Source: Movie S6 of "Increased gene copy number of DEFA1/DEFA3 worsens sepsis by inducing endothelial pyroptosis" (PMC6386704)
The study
The authors made transgenic mice carrying low or high copy numbers of the human genes DEFA1/DEFA3, which encode the neutrophil peptides HNP1-3 (mice naturally lack neutrophil defensins). They compare these with wild-type mice after cecal ligation and puncture (CLP), a sepsis model, or after a sham operation.

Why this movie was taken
It is a sham-operated control from a set covering three genotypes, with and without CLP. It shows a mesenteric vessel in a living, anaesthetised high-copy-number mouse, 72 h after sham operation, by two-photon microscopy. Leukocytes were labelled by intravenous rhodamine 6G (red). Single main panel; the small box at top right is a software overview. 50 frames; the printed clock suggests about 3.4 s per frame, but it reads 3.363 s in the first frame shown and 0 in the last, so it may reset. Scale bar 100 µm.

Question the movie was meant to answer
How do labelled leukocytes behave in the vessel of this mouse, and do any stay stationary along the vessel wall?

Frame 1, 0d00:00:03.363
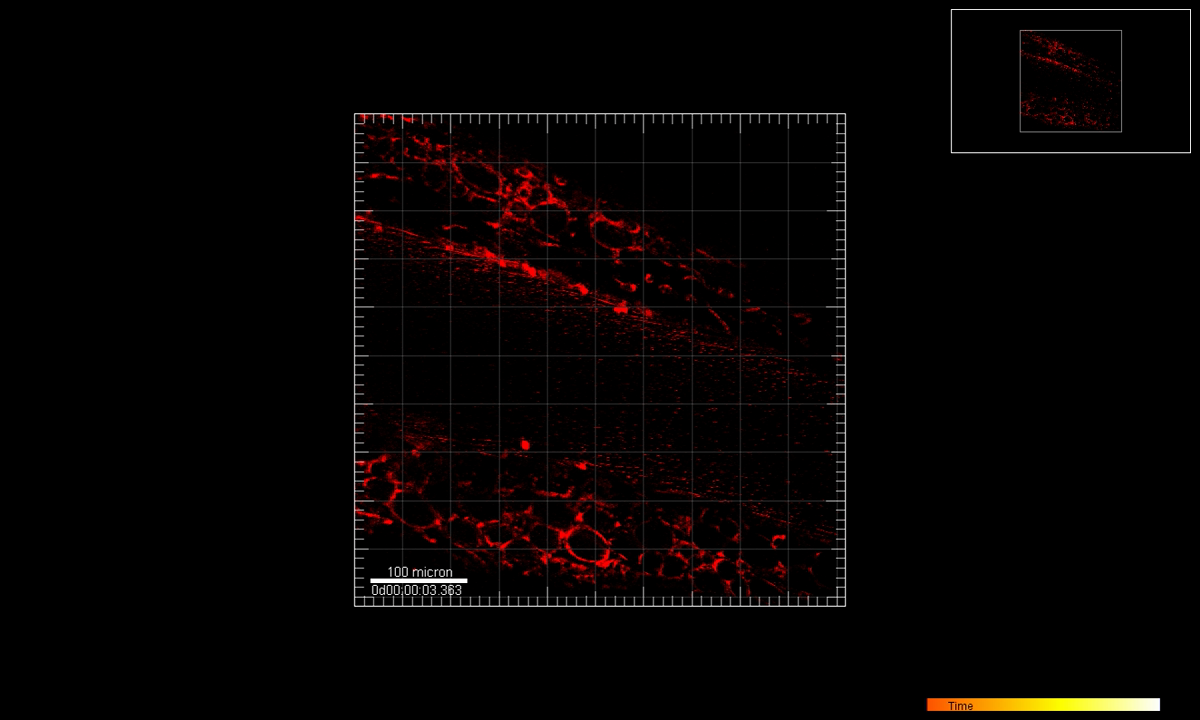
The vessel running across this field, about 170 µm wide, carries blood through mesenteric fat in a living mouse. Rhodamine 6G collects in energised mitochondria, so it marks leukocytes but also platelets and, to some extent, endothelium and tissue cells. The ring-like outlines on both sides are probably adipocytes, with dye in the thin cytoplasm and capillaries around unstained lipid.

In other postcapillary venules, selectins capture leukocytes and let them roll; chemokine signals then activate integrins that hold them on ICAM-1, before some crawl or emigrate. Sepsis normally strengthens this sequence. This mouse should carry many copies of the human neutrophil defensin genes but had only sham surgery, so it tests whether the transgene, with the residual effect of surgery, is enough to make leukocytes stick.

Blood is probably flowing now: fine dashes lie in the lumen, mostly near the walls, as expected if passing platelets or leukocytes are smeared during scanning. Several compact bodies, roughly 10 µm across and leukocyte-sized, line one wall, some in a nearly continuous row, and one or two lie near the opposite wall. They are candidates for slow rolling or firm adhesion, but one frame cannot separate these, and some may be stained endothelial or perivascular cells.

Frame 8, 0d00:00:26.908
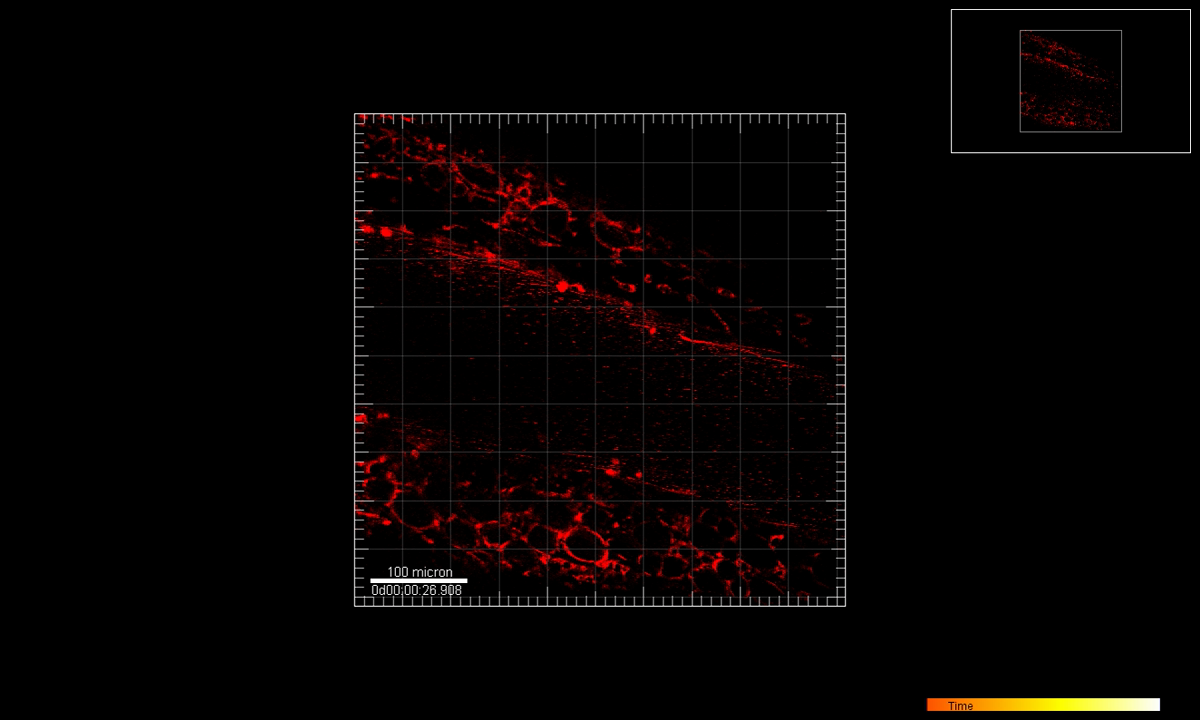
Most of the leukocytes along the vessel wall are moving, probably rolling, rather than firmly attached. The surrounding fat stays in register, yet most of the compact cells beside both walls occupy different sites from scan to scan. The near-continuous row in the earlier note had already broken up 3.4 s later, so it was a passing group rather than an adherent one.

Their compact outlines argue against free flow, which would smear them like the fine dashes. In other venules, P-selectin binding PSGL-1 slows leukocytes this way, its bonds breaking and reforming under shear; surgical exposure of the tissue alone brings P-selectin to the endothelial surface [PMC4396399]. The long streak now on the upper wall is probably a faster cell, drawn out by scanning. With several cells and 3.4 s between scans, I cannot safely match individuals or measure speed.

One bright, diffuse patch on the upper wall stays put throughout, and fainter fixed smears lie on either side of it along the same wall. The faint ones are probably stained wall tissue. The bright patch could be an adherent leukocyte, but its blurred outline fits stained wall tissue better. Firm arrest therefore looks rare over these 24 s.

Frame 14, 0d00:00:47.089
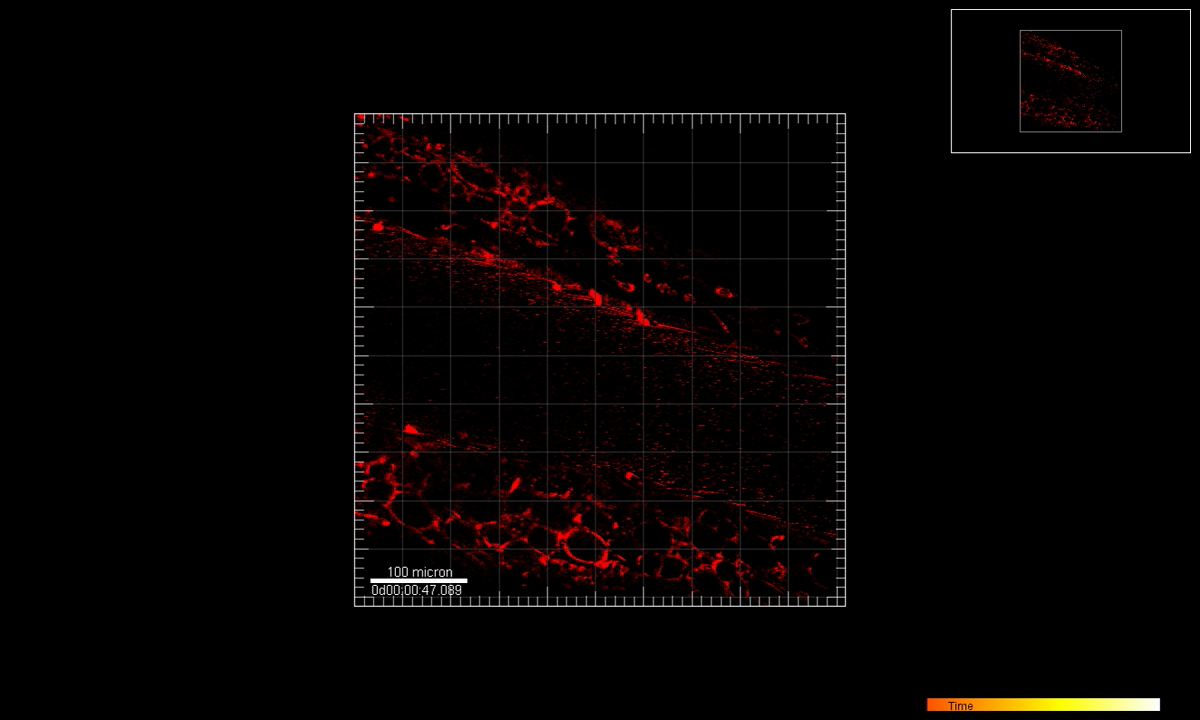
Leukocytes keep arriving and leaving along both walls, so rolling, with frequent turnover, remains the best reading. The opposite wall shows it best: it carries several compact cells at first, is nearly empty ten seconds later, and then gains new ones. Integrin-arrested cells would have stayed. If the cell now near that wall's upstream-looking end is the one just entering the field a scan earlier, it covered about 55 µm in 3.4 s, or roughly 16 µm/s. That lies between the roughly 60 µm/s reported for resting mouse mesenteric veins of similar width and the 7 µm/s reported after LPS [PMC3919751].

The first wall is less clear. One site has held a cell for the last four scans, about 10 s, but its outline keeps changing, so this may be a brief pause or successive rollers passing a sticky endothelial patch. Only the bright wall patch and the fainter fixed smears beside it persist throughout.

An elongated body has appeared outside the wall within one scan, too fast for emigration; it is probably a leukocyte in a small vessel of the fat.

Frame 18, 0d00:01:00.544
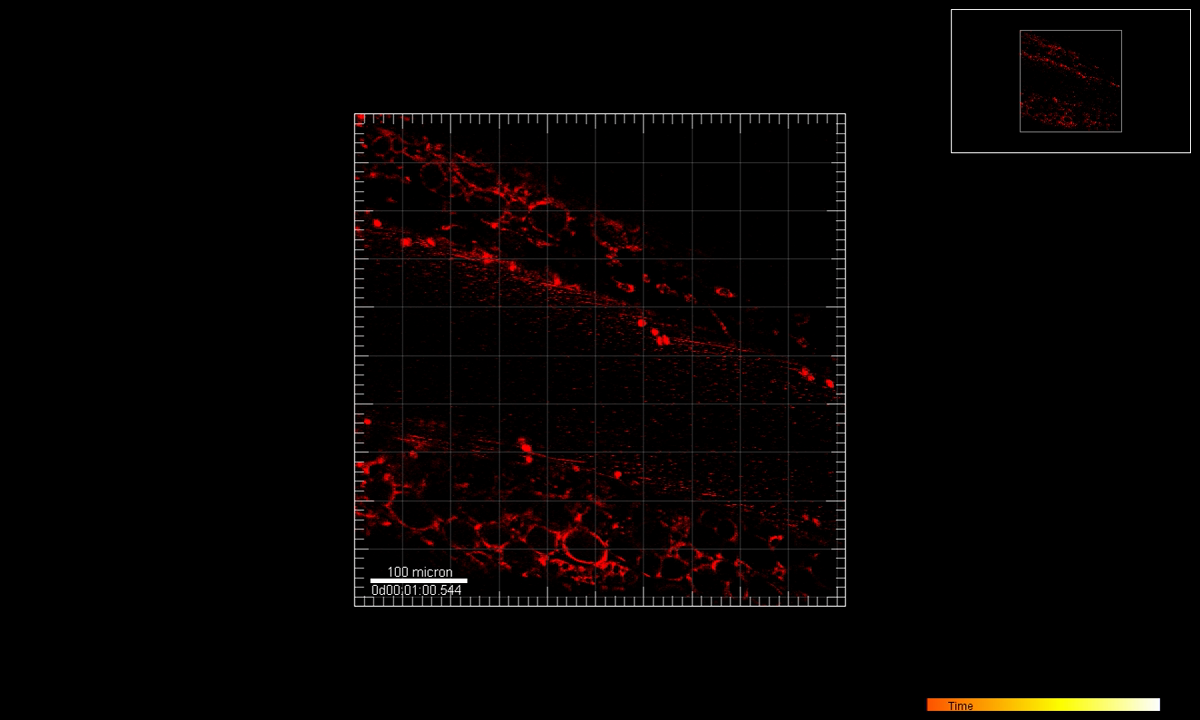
Leukocytes are still rolling along both walls, and their numbers fluctuate. Rollers are sparse at 57 s, then 3.4 s later many compact cells dot both walls, including tight groups of two to four far downstream. Cells arriving independently would bunch like this by chance from time to time, so the burst need not mean a rise in adhesion; cells slowing one another could add to it.

The opposite wall allows a tentative speed. A large, possibly paired body near its upstream end is replaced one scan later by a pair about 100 µm downstream, near 30 µm/s if these are the same cells. That is faster than the earlier estimate but still plausible for selectin-mediated rolling.

Further along that wall, one site held a cell for about 7 s, looked empty, then was filled again nearby, suggesting pausing or successive rollers. Apart from the bright wall patch, I see no convincing firm arrest. The elongated body outside the vessel has faded, favouring a cell in transit over an emigrated one.

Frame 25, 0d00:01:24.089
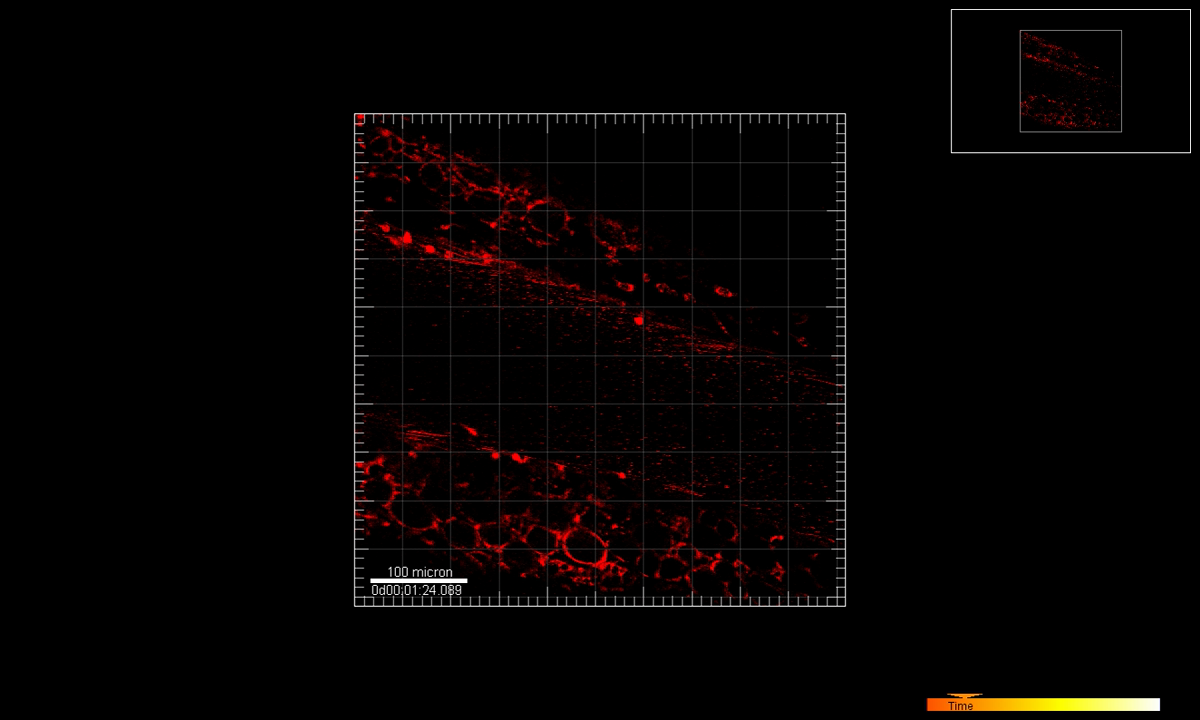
Rolling continues on both walls, and the wall facing the first one now gives a more consistent speed. Groups there seem to advance by a similar step each scan: two or three cells near its upstream end at 67 s match a group about 80–90 µm downstream at 71 s, and a trio entering at 81 s matches one about 110 µm further on at 84 s. That suggests roughly 25–33 µm/s, assuming the matches are right. The site I earlier read as a possible pause is better explained by successive rollers: the cells there shift by about 10 µm in either direction, the site is clear at 81 s, and it is filled again at 84 s.

The first wall is less uniform. A cluster well downstream kept rearranging from 61 to 67 s and was gone by 71 s. A row of four cells had reached the same region by 74 s, and one cell at a time occupied it from 77 to 84 s, never at quite the same point. Locally denser selectin, or cells slowing one another, could explain this; replacement between scans could too. Only the bright wall patch and the faint smears beside it persist, so I still see no clear firm adhesion.

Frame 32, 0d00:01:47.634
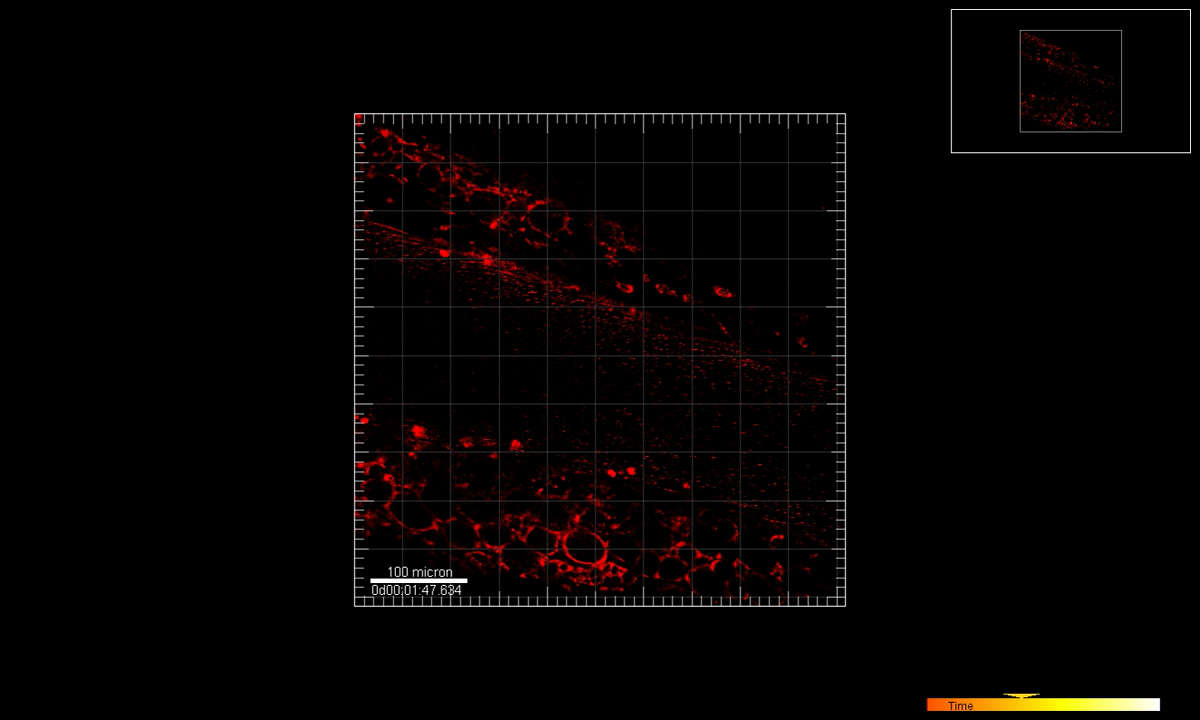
Leukocytes are still passing along both walls, in numbers that swing from scan to scan. The facing wall is almost clear of compact cells at 104 s, yet one scan later it carries several, including a pair about 270 µm into the field. The nearest possible source for that pair, a faint cell near the upstream end, would have had to cover some 215 µm, about 65 µm/s. That is near the rolling speed reported for resting mouse mesenteric veins [PMC3919751]; the pair may instead have entered the thin two-photon section from wall above or below it. Another cell in the same scan lies about 110 µm beyond that source, which would again give about 33 µm/s, so matching alone cannot fix one speed.

On the first wall, a site well downstream is occupied at 84, 91, 94, 101 and 104 s, but two cells straddle it at 87 s, and it carries only faint signal at 98 and 108 s. Cells there also appear slightly further upstream on later scans. Successive rollers, perhaps slowing at a stickier stretch, explain this better than integrin-mediated arrest. The bright wall patch persists, still more like stained tissue than an adherent leukocyte, so no obvious new firm adhesion has appeared here.

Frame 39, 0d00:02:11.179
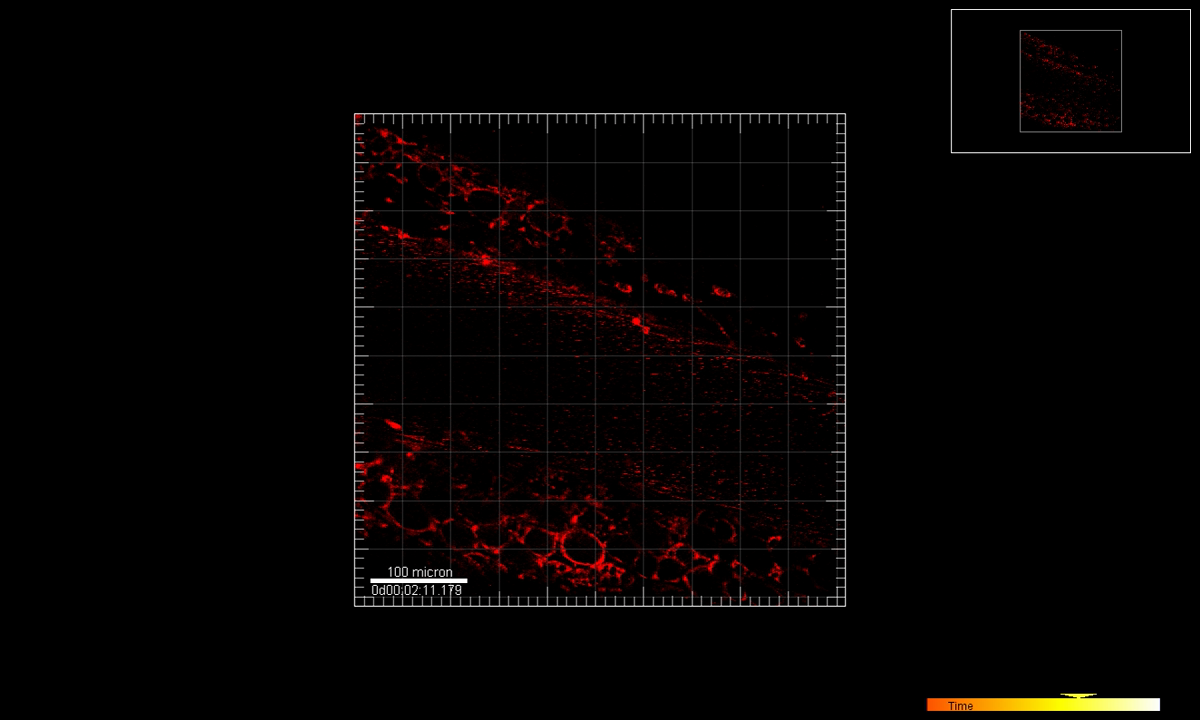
Leukocytes keep rolling and turning over, but a downstream stretch of the first wall now gives the strongest hint yet of slowing. Compact cells are there at 111, 118, 124, 128 and 131 s; at 128 and 131 s one occupies practically the same spot, with a neighbour just beyond it at 131 s. The stretch is nevertheless empty at 114 and 121 s, and between scans the cells shift and change number, so no single attached cell explains the sequence. Successive rollers or slow rolling, perhaps over locally dense selectin, could; a brief integrin-assisted stop is possible at the end, though 3.4 s is too short to call it firm adhesion.

The facing wall supports turnover. Cells reappear near one mid-wall site on most scans until 128 s, yet by 131 s that site is empty and only an elongated cell near the upstream end stands out. The bright patch on the first wall still persists, so its identity remains the main uncertainty about stationary cells.

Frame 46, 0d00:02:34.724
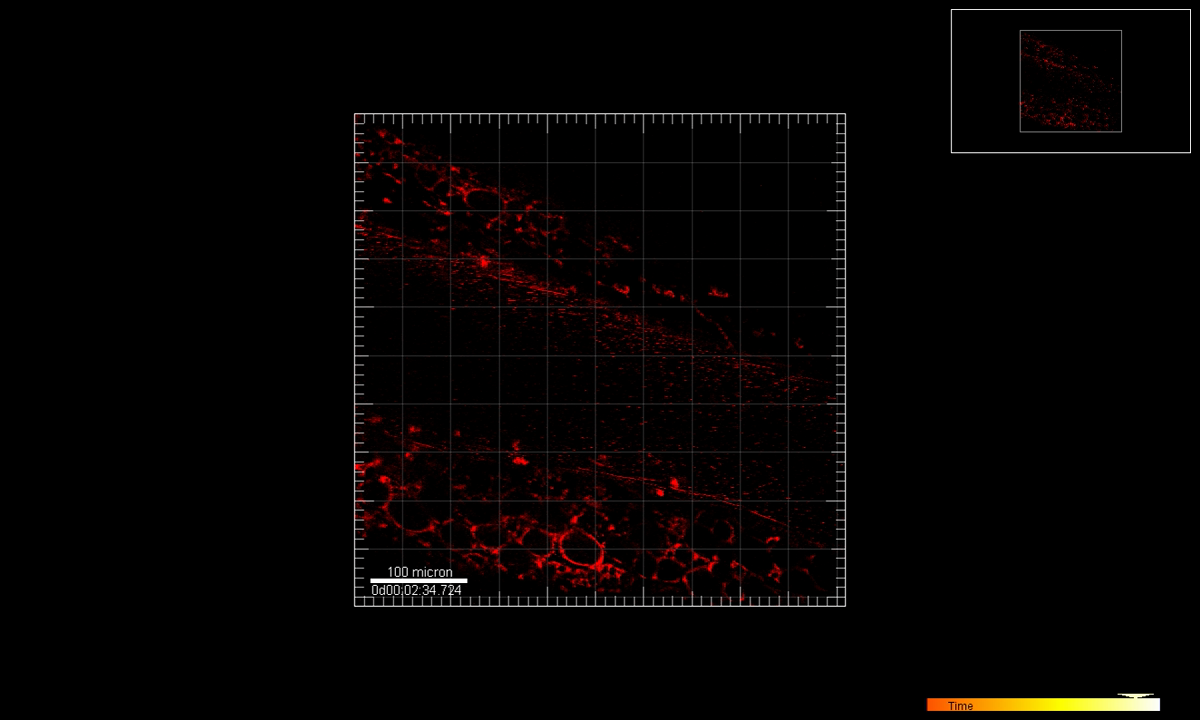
Leukocytes that looked ready to stop on the first wall have moved on, so the transient slowing never became firm adhesion. At 135 s two cells lie about 10 µm beyond the downstream site, at 138 s it is empty, and at 141 s two more are there, gone again by 145 s. That wall now carries almost no compact cells.

Two cells entering it at 135 s match a pair with nearly the same spacing about 170 µm downstream at 138 s, near 50 µm/s. On the facing wall, a bright cell seen from 131 to 138 s would have covered about 130 and then 185 µm per scan, or 40–55 µm/s, though a smaller cell at 135 s could also have supplied the last position. If these matches hold, some cells travel faster than 25–33 µm/s, as in resting mouse mesenteric veins, where leukocytes roll at about 60 µm/s [PMC3919751]. They probably roll or skip on short-lived selectin bonds, as expected when integrins are little activated. Some may be in near-wall flow.

The wall patch persists, with a compact, leukocyte-sized core. Adhesion in such veins is scored as 30 s without visible movement [PMC3919751], so if it is a leukocyte it would count as one adherent cell; stained wall tissue remains possible.

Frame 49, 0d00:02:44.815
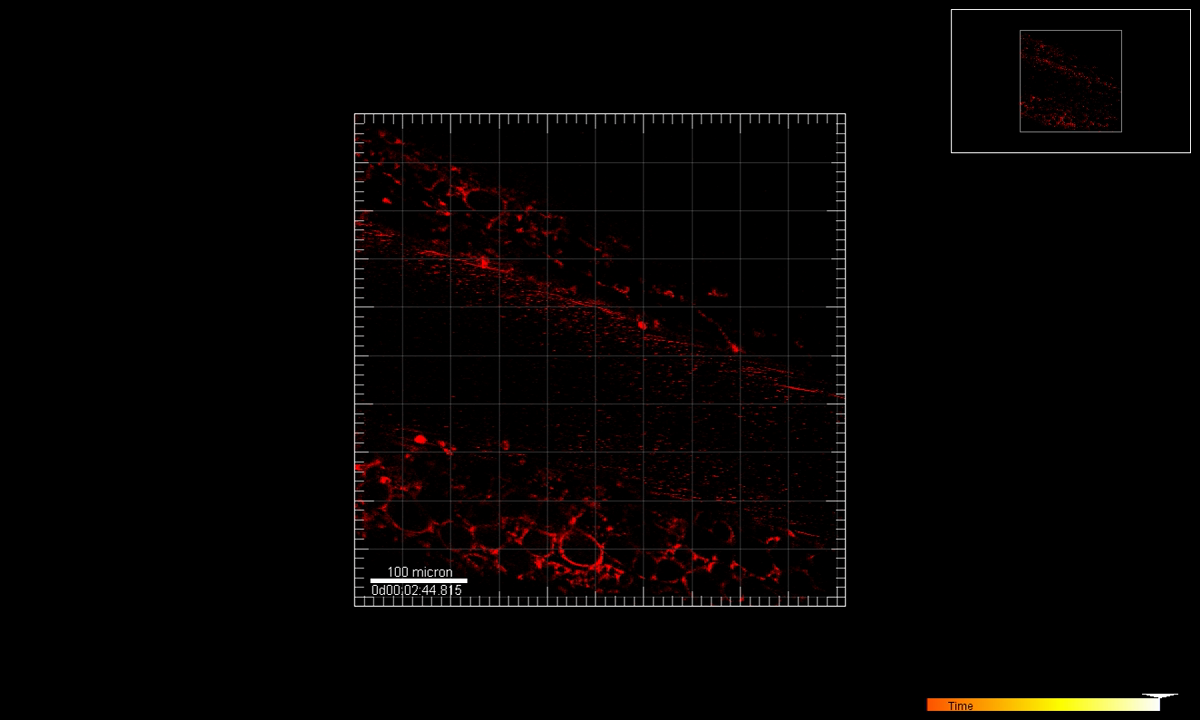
Leukocytes return to the first wall in a burst, and again none of the newcomers visibly stays. Three enter its upstream part at 158 s, at least seven line it at 161 s, and only two or three remain by 165 s. The wall can therefore still capture cells after the lull. Even so, it has averaged about three distinct cells per scan over the last half minute, against about six in the first 45 s, while the facing wall shows no such fall. The fat beside the first wall has lost more than half its signal, so focal drift may hide rollers there, and a real drop in rolling cannot be claimed.

Speeds vary too much for a single estimate. If the matches hold, the facing wall's mid-field group moves about 95 µm in one scan (28 µm/s), while cells entering later advance only 40–60 µm (12–18 µm/s). The downstream pair at 161 s has no clear predecessor, so it travelled fast or came from out of plane. Varying selectin bonds and local shear would give this spread.

One cell now sits where a thin strand meets the first wall, possibly at a side-branch mouth; whether it stops is unknown. The wall patch has stayed on its site for about 160 s, keeping its position to within a few micrometres of the drifting tissue. It remains the main candidate for firm adhesion, with stained wall tissue the other reading.

